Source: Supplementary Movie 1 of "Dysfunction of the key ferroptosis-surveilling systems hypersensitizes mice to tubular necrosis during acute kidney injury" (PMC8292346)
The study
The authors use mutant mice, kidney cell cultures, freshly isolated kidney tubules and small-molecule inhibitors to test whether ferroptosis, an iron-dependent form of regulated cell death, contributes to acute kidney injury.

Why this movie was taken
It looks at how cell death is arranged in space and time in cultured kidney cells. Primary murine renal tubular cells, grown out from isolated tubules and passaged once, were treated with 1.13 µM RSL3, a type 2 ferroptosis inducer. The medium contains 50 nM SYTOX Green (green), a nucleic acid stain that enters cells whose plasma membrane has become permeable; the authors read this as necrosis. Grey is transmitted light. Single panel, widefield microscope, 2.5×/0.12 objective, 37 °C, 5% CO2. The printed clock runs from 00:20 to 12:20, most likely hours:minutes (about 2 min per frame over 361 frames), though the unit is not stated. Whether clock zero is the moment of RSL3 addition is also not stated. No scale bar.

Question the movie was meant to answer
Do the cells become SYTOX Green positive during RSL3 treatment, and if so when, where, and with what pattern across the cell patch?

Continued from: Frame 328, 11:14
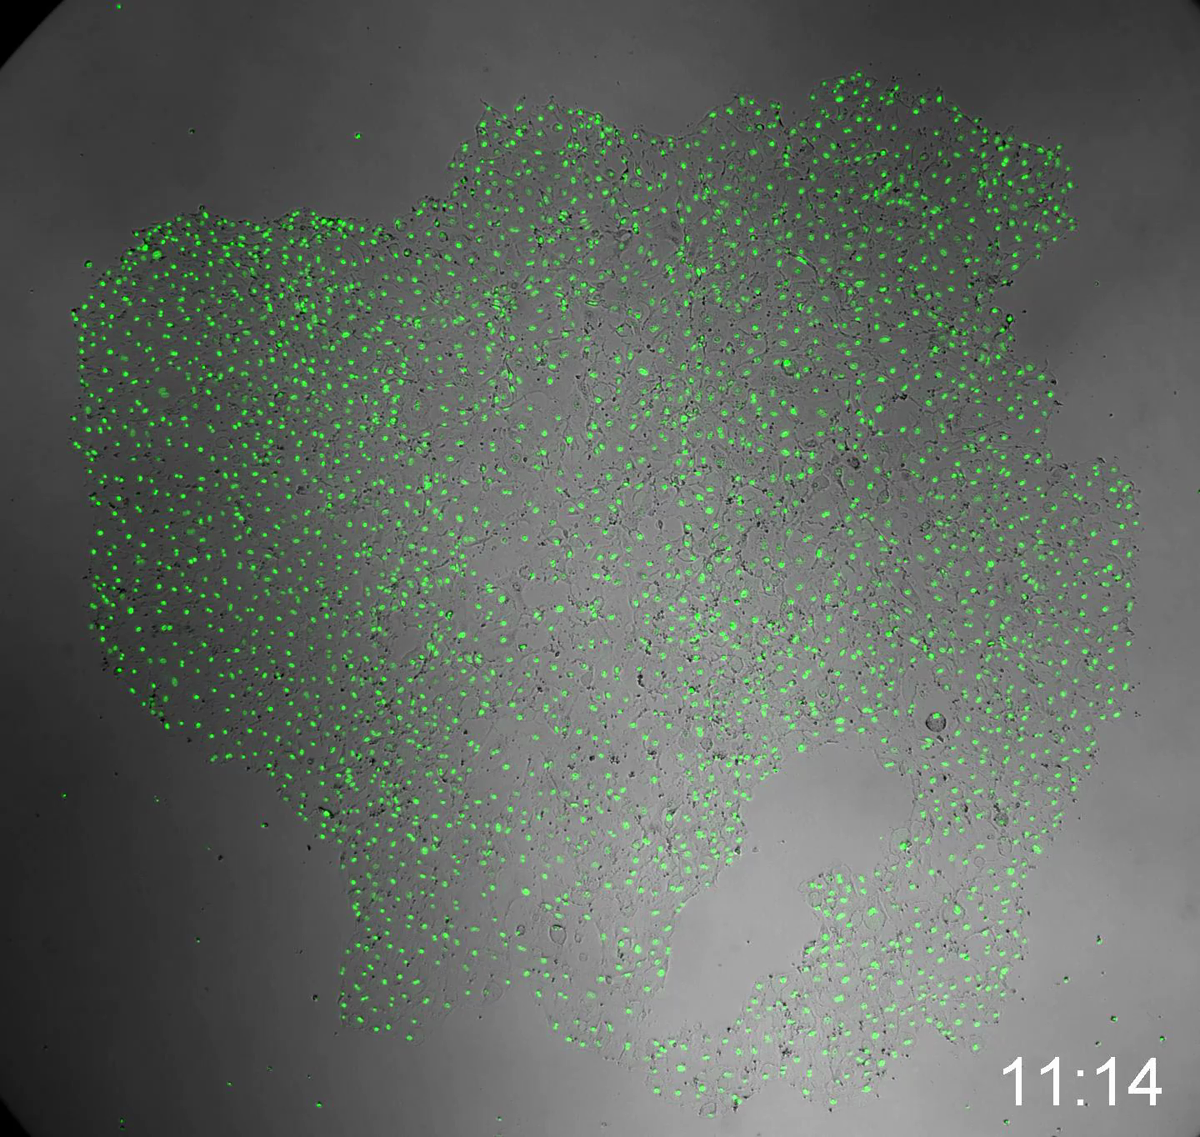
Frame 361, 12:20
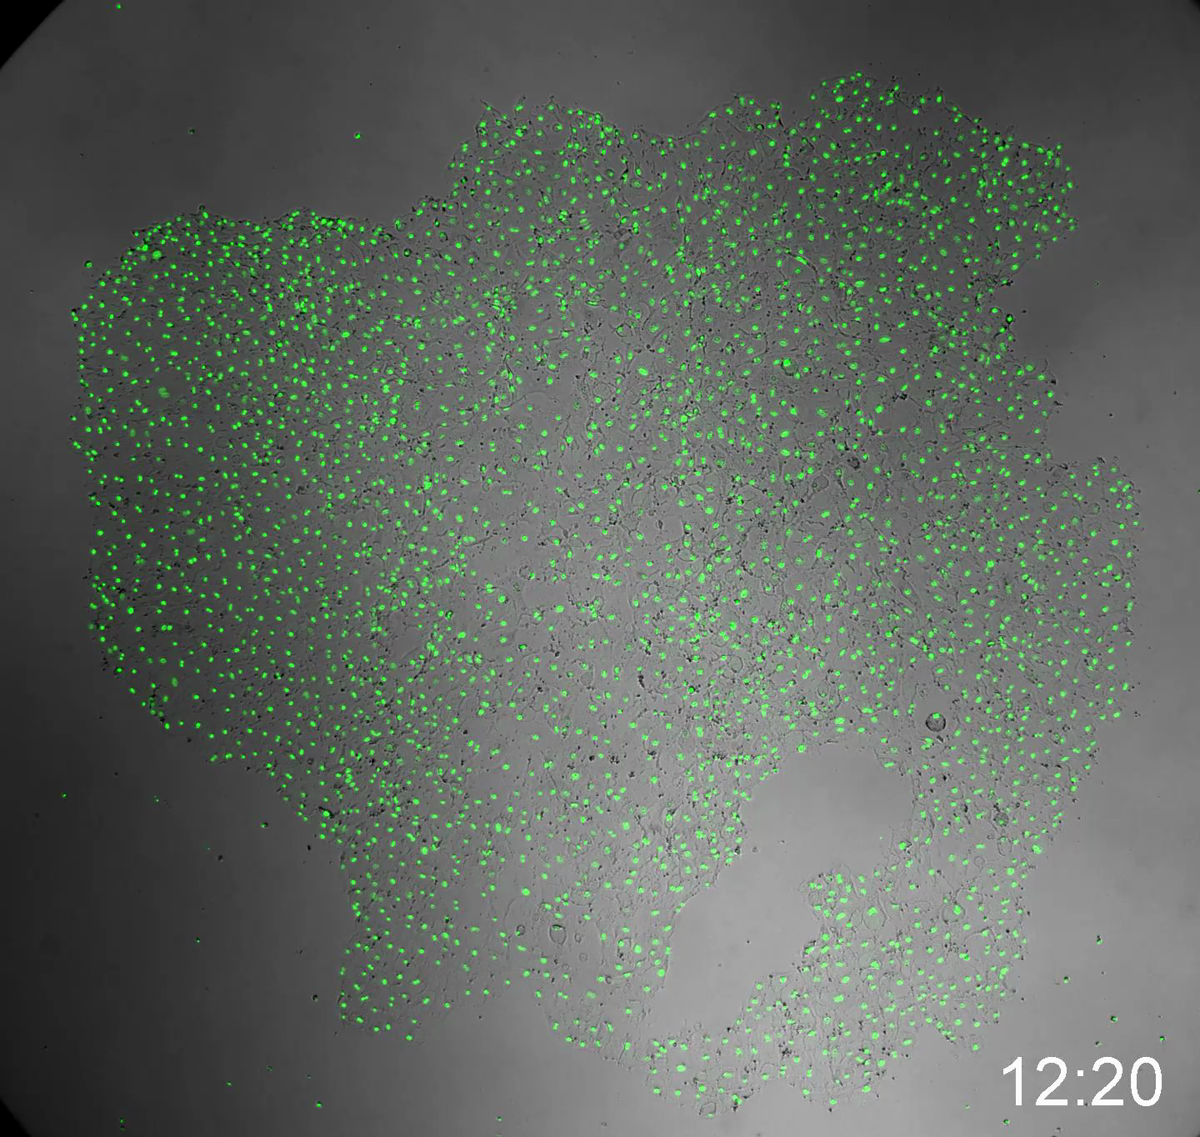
The epithelium remains dead and nearly static: over these 66 clock minutes only a few isolated late nuclei become positive, no new group does, and the nuclei keep their positions. Nuclei that leaked late still brighten slightly at first and then level off by about 12:00. The interval is longer than the 45 or so minutes a nucleus typically takes to go from first detection to half its final brightness, so the plateau is now firmer than the earlier short intervals could show. It fits exhaustion of susceptible cells, although at least one well-outlined right-central cell still shows almost no nuclear dye and a few others could be missed at this magnification.

No cells visibly spread into the large gap or rebuild the margin, as intact tubular cells might be expected to do given longer, so there is no sign of repair. Nothing detaches in bulk either; the remains are probably held by residual adhesions and matrix.

Across the movie, membrane rupture follows a lag, starts mainly at free borders, gains interior clusters and finishes in separate interior patches, latest in the upper centre. Beyond the outermost several cell rows, distance from the edge no longer predicts when a cell leaks. The clustered order fits cell-to-cell spread, but graded sensitivity remains possible, and without an untreated or inhibitor-treated sheet the movie alone cannot assign the death to ferroptosis.

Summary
Primary tubular cells form an attached epithelial sheet. From other work, RSL3 disables GPX4, so phospholipid peroxides can accumulate until the plasma membrane leaks; SYTOX Green reports only that last step. At 00:20 nearly all cells exclude dye, and the few positives probably died earlier. After a lag with only scattered deaths from about 01:50–02:00, rupture begins at several free borders from about 03:30 and accelerates after 04:20. Of the nuclei that finally stain, about 8% are positive at 04:50, a third at 06:20, two-thirds at 07:50, nine-tenths at 09:20 and 99% by 11:00; half of all deaths fall between about 05:55 and 08:10. The rims deepen and interior clusters grow, then merge, with the upper-central interior latest. From about 11:00 to 12:20 the sheet is almost static, its remains still attached. Local spread of lipid peroxidation or graded loss of each cell's antioxidant reserve could both produce this order. RSL3 makes ferroptosis likely, but the movie does not prove it.

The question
Yes. The movie clearly shows that nearly all cells become SYTOX-positive: compare 00:20 with 11:00 and 12:20. It also shows when and where: border-led onset at 04:50, a largely filled sheet with interior survivors at 09:20, and a near-plateau by 11:00. The pattern is edge-first over roughly the outer several cell rows; deeper in, distance from the edge no longer predicts timing, and early clusters and late patches are interspersed with no clean front. Close interior neighbours die at somewhat more similar times than chance, but the link is weak and fades within about three nuclear spacings. This is synchrony over hours, not a travelling wave like the steady one reported in retinal pigment epithelial cells deprived of cystine (PMC11639682). The movie answers only partly why the order arises, because neighbour-to-neighbour spread and graded sensitivity are not separated. Without untreated or ferrostatin-1-treated sheets, it cannot establish that RSL3 or ferroptosis caused the deaths. Delay after dosing is uncertain because clock zero is undefined.

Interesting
First, some cells retract before they leak. A very broad, thin cell above and to the right of the large gap contracts between 03:34 and 03:48 into a compact rounded body and bares its substrate. It excludes dye at 04:20, shows a trace at 04:50, loads its nucleus from about 05:40 to 07:20 and keeps that dye to the end. Borders also become jagged by 04:50, including upper-right stretches where few cells are positive. Confidence is high for this cell and moderate for the borders. Rounding precedes membrane breakdown in RSL3-treated fibroblasts (PMC8167089). A lipid-peroxidation probe with an actin reporter, with and without ferrostatin-1, would test the order.

Second, local crowding does not predict death time inside the sheet: the broad cells in the middle die slightly before the packed left lobe's interior, while the upper centre, with intermediate spacing, dies last. Contact may act both ways, since crowding can restrain YAP and protect (PMC8717939), yet close membranes can pass ferroptosis on (PMC11947162). Cell state, such as FSP1 level, is a guess. Patterned densities, FSP1 inhibition and cell-free gaps cut across the sheet would test these.

Third, nuclei load dye slowly, taking a median of about 45 minutes from first detection to half brightness and often two hours to approach full brightness. Small, slowly growing leaks are possible, but the low dye concentration or slow binding could also explain it. The slow rise is clear; its cause is uncertain. Dyes of different sizes, or adding SYTOX at a higher dose, would tell.

